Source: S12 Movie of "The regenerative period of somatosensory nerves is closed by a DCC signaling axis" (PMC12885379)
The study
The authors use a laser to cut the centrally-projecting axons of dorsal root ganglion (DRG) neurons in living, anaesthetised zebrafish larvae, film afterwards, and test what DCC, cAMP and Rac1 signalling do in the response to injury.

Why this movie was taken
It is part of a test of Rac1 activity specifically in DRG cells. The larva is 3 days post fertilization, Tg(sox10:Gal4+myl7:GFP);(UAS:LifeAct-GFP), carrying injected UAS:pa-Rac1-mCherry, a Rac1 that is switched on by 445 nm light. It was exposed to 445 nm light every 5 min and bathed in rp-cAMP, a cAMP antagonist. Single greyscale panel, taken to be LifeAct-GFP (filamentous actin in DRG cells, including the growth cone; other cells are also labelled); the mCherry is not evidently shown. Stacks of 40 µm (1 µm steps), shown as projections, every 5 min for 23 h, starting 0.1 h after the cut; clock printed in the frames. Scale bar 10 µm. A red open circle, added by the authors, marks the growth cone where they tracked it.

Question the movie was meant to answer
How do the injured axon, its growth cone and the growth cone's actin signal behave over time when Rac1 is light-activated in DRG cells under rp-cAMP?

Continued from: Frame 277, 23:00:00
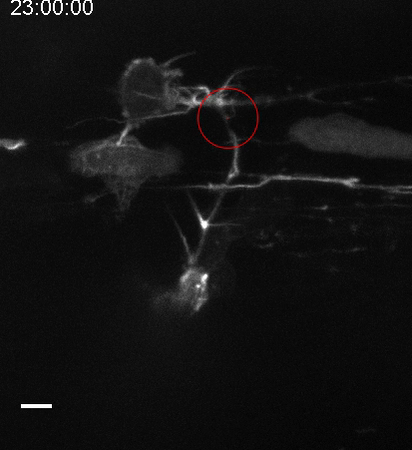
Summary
DRG sensory neurons normally send central axons dorsally into the cord; after a cut, a growth cone must rebuild actin protrusions and turn them into stable shaft. Here the marked axon formed an actin-rich hub with radiating filopodia from about 00:40, then alternated between dorsal extension and retreat. Its first advance (03:40-03:50), mostly a thin spike filling with actin, was lost by 04:50 as a hub formed lower on the shaft. In the second (06:30-07:20) the tracked hub fell back at 07:35-07:40, but thin dorsal strands survived. From 09:40 the axon held a dorsal arm, although actin faded and refilled along it (11:20-12:35), a thin strand crossed a neighbouring cell to the dorsal fibres by 12:30, and that tip was lost at 15:20. From 16:40 it turned along the cord's axis, and by 20:00 it had a branched arbor. At 23:00 a thin arm and hub remain, roughly 50 µm beyond the ganglion, while filopodia still sprout near its base. Actin probably drives exploration, with microtubules or adhesion retaining the arm. Other sox10-lineage cells remodelled and migrated around it throughout.

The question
The movie largely answers the descriptive question, but not the causal one. The injured axon stays protrusive for 23 h and gains roughly 22 µm dorsally after allowing for tissue drift (compare 05:15 with 14:15 and 23:00). Its actin moves repeatedly between shaft tufts and tip: radial hub at 05:15, leading strand plus shaft filopodia at 08:55, thin distal tip at 14:15, distal hub plus proximal tuft at 23:00. Its tracked site fell 6 µm or more within 30 min about eight times, partly because the marked site moved between tip and shaft. No such fall occurred in single larvae of the unlit PA-Rac1 (S11), rp-cAMP (S5) or DMSO (S3) movies, and the S11 and S5 tips were mostly compact actin spots or clumps. This fits earlier work in which light-activated Rac1 prevented stable, invasion-like actin concentrates in DRG axons (PMC6362287), but one larva per condition cannot establish cause. The late overall dimming may include bleaching or lower expression. Branching along the cord's axis (17:05-20:00) suggests spinal entry, but overlapping cells and projected depth leave it unproven.

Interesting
1. The distal shaft often loses actin as a hub builds lower down (04:30-04:50, 07:25-07:40), yet at 12:00-12:35 a faint shaft refills from its base. A surviving microtubule core could decide between collapse and recovery; in earlier work the microtubule stabiliser Taxol let most cut DRG axons avoid their second retraction (PMC6996490). The sequence is fairly certain, the mechanism speculative; imaging LifeAct with EB3 or a microtubule label, plus local microtubule disruption, would test it.

2. Sox10-lineage cells repeatedly reach the axon and leave, and a spindle-shaped cell migrates from beside the ganglion to the arbor, moving roughly 45 µm between 19:25 and 20:00. They could guide, support or obstruct the axon. Their movement is clear, contact uncertain; separate glial labels, single-plane imaging and ablation of the cells would test this.

3. A proximal tuft keeps sprouting beneath the established arm, still at 23:00. Protrusion may not be confined to the tip because Rac1 is activated cell-wide. Persistence is fairly certain, cause unknown; compare light restricted to the tip or shaft with no-light and light-insensitive Rac1 controls in several larvae.

